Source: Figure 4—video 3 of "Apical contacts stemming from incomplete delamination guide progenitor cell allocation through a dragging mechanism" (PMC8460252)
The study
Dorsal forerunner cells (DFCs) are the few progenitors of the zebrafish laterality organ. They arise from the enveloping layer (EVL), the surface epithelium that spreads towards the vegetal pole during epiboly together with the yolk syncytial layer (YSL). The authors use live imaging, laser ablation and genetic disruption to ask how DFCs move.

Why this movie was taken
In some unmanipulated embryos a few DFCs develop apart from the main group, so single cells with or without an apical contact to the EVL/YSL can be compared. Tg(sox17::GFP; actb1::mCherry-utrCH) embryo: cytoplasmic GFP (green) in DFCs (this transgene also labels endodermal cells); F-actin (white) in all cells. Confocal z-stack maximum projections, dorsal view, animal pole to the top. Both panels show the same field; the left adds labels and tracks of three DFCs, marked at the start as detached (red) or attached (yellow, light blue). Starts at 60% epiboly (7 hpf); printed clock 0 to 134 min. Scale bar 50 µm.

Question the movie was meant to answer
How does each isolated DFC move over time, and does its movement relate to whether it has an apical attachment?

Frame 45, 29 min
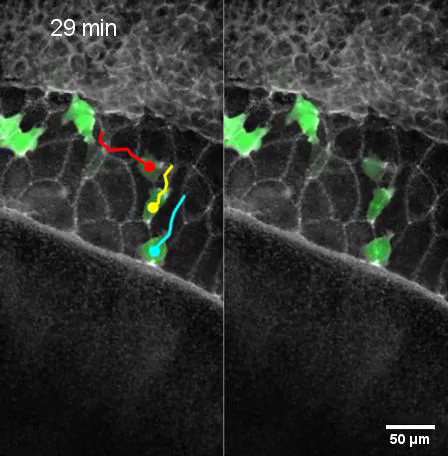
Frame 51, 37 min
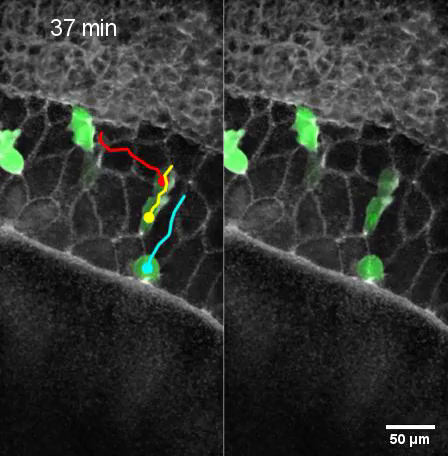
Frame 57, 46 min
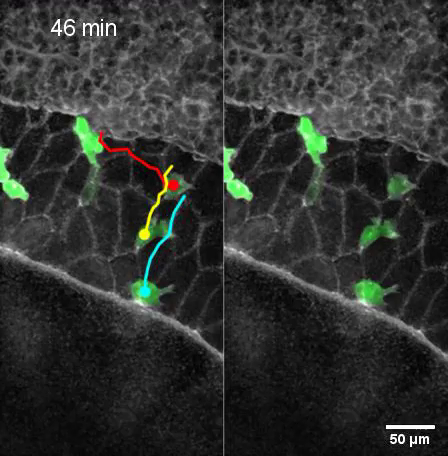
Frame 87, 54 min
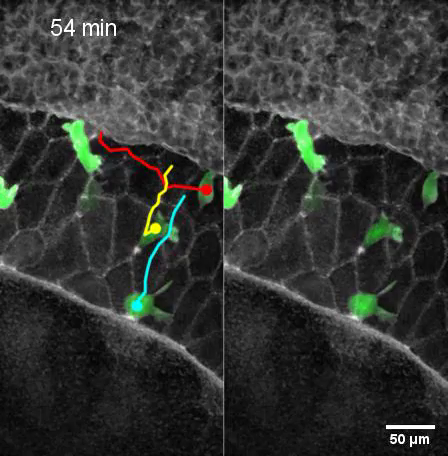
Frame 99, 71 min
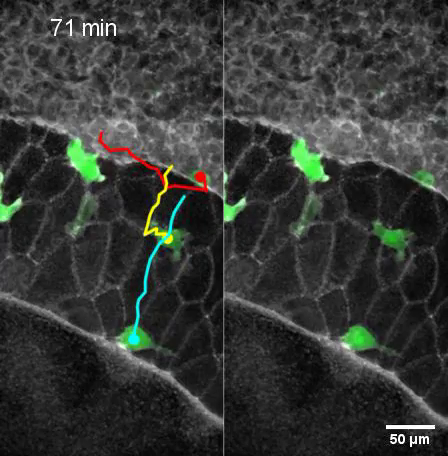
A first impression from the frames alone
A second cell pair seems to be stretched and then uncoupled: the bright cell extends toward the EVL-following faint cell, then shortens back onto the deep-cell front. Seen: the bright cell starts compact at the deep-cell edge, becomes a vegetal-pointing rod by about 29-63 min with its tip at the animal-ward end of the faint cell, then shortens (71-79 min), compacts on the front by 84 min and later lies along it. Fine F-actin lines span the widening gap near 79-84 min, while the faint cell moves on vegetally. Inference: a cell held by deep cells at one end and linked at the other to a cell moving with the EVL would be stretched and then released. This would be a second case of coupling between sox17-positive cells, independent of the tracked pair, and suggests that adhesion to deep cells can win against indirect towing. Self-driven extension and retraction, or EVL junctions seen as threads, could look the same.

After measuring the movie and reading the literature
Brief, possibly pulled contact between two zebrafish cells
In one zebrafish embryo, one cell stretched out towards and touched a neighbour carried along by the moving surface layer, then lost contact and drew back, but the film cannot show whether it was pulled or moved by itself.

The decisive tests, cutting the contact and optical sections, cannot be run on this projection, so cause and force stay untested. What follows is 1 pair in 1 embryo.

The event is real. The bright sox17-positive cell at the deep-cell front is compact at first, becomes a rod pointing vegetally, peaks at about 65 um at 54 min, and is down to about 42 um by 80 min. The faint cell beneath it carries an F-actin spot at its vegetal end and moves nearly with tracked EVL features, so it behaves like an attached DFC the authors did not track.

The kinematics partly fit the reader's story. From 38 to 54 min the cells touch in projection, and the rod's tip moves at EVL pace (1.67 against 1.58 um/min to 50 min) while its animal end lags at 0.75 um/min. From 63 to 75 min the faint cell falls behind the EVL (0.85 against 1.41 um/min). Between 75 and 80 min the bright tip makes its only backward step, about 7 um, the faint centroid steps about 4 um forward relative to the EVL, and the gap opens lastingly. That is what release of a pull would give, but it is one time step, close to tracking error, and the faint cell's vegetal end hardly moves.

Other measurements weaken passive stretch. The tip is broad and branched, not a taut neck. A gap is visible at 59-63 min while the cell is still long. Cell length and separation correlate only weakly. Much of the shortening before 75 min is the animal end catching up with an advancing tip. Later the same cell, or an unresolved pair, lengthens to about 87 um along the front with no partner. The fine actin lines meet EVL vertices and outline an EVL cell, so I read them as junctions, though one segment fades and this is not proven.

The tip matches the EVL as well as it matches the faint cell, so the partner could be the EVL underside, a substrate known for killifish deep cells.

The source paper shows this embryo in Fig 5E without comment on the pair. Fig 7F shows an almost identical parting after E-cadherin knockdown, and Fig 8 shows contacts that hold. DFC protrusions that bounce back are described at the mesoderm border. None of the four other movies showed the full sequence in sampled frames.

Conclusion: a confirmed single event in which a motile cell makes and loses a contact; towing is possible but unproven. A fast z-resolved movie with a cut at 45-50 min would decide.

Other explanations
1. Stretch and release by DFC-DFC adhesion (about 40%). For: tip/EVL co-motion at 38-54 min, faint-cell lag at 63-75 min, opposite steps of the two cells at 75-80 min. Against: gap visible before release; blunt motile tip; length versus separation only weakly correlated (Spearman 0.52, p 0.13 to 75 min; 0.20, p 0.45 to 105 min). Recoil within seconds to minutes, as in Fig 4D, would be missed at this interval.
2. Traction on the EVL itself, with the faint cell only nearby (part of the favoured 50%). For: the tip matches the EVL equally well at 38-54 min, so the partner cannot be told; long EVL borders converge on the tip. Against: does not by itself explain the faint cell's lag and forward step.
3. Thread as a membrane bridge. Disfavoured, not excluded: at 79-84 min the line ends at a junction vertex and borders a dark EVL cell, but the segment fades after 88 min in EVL-registered frames, which an EVL border need not do. Short actin spikes at the faint cell's animal end could be retraction fibres or protrusions.
4. Eph/ephrin-type bounce from mesoderm: fits poorly, since the protrusion points away from mesoderm.
5. Projection/display artefact: depth is hidden and the bright GFP is strong, so the contact is only in projection; the length changes far exceed threshold error.

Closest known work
Nearest, PMC8460252 (source, opened): Fig 7F, the same geometry of DFCs parting between front and attached group; it is E-cadherin knockdown and a multicellular string. Fig 8: protrusion-made contacts between DFCs, which persist and coalesce. What is left as new: one unmanipulated pair in which contact is made and then lost.
PMC5465322 (killifish, passages opened): deep cells are dragged by the EVL through E-cadherin, also move on their own, are not stably anchored and are attracted to EVL borders; the rival mechanism in another fish, no DFC pair.
PMC4958335 (Eph/ephrin, passages opened): DFC protrusions extend and retract on touching mesoderm; different partner and direction.
PMC11374761 (search abstract only, not opened): cdon loss impairs DFC clustering; no comparable event in the abstract.

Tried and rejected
First faint-cell segmentation locked onto the red-tracked cell and was discarded; a seeded one works from 38 min but not before, so contact before 38 min rests on eye only. Deep-front detection by column intensity step was unreliable at x=300 because the bright cell overlies it, so the bright cell's animal end was used. EVL motion is the mean of three patch tracks, which spread by s.d. 2.2 px in y and 5.4 px in x by 96 min; faint-cell offsets of a few px are therefore near the error. Averaging EVL-registered frames to test the thread was inconclusive. One search for in vivo tug-of-war or rupture between migrating cells gave nothing relevant. An earlier draft of this report said the faint cell showed no jump at separation; re-reading a check shows a small lag and forward step, now reported. I did not re-test that step with other thresholds.

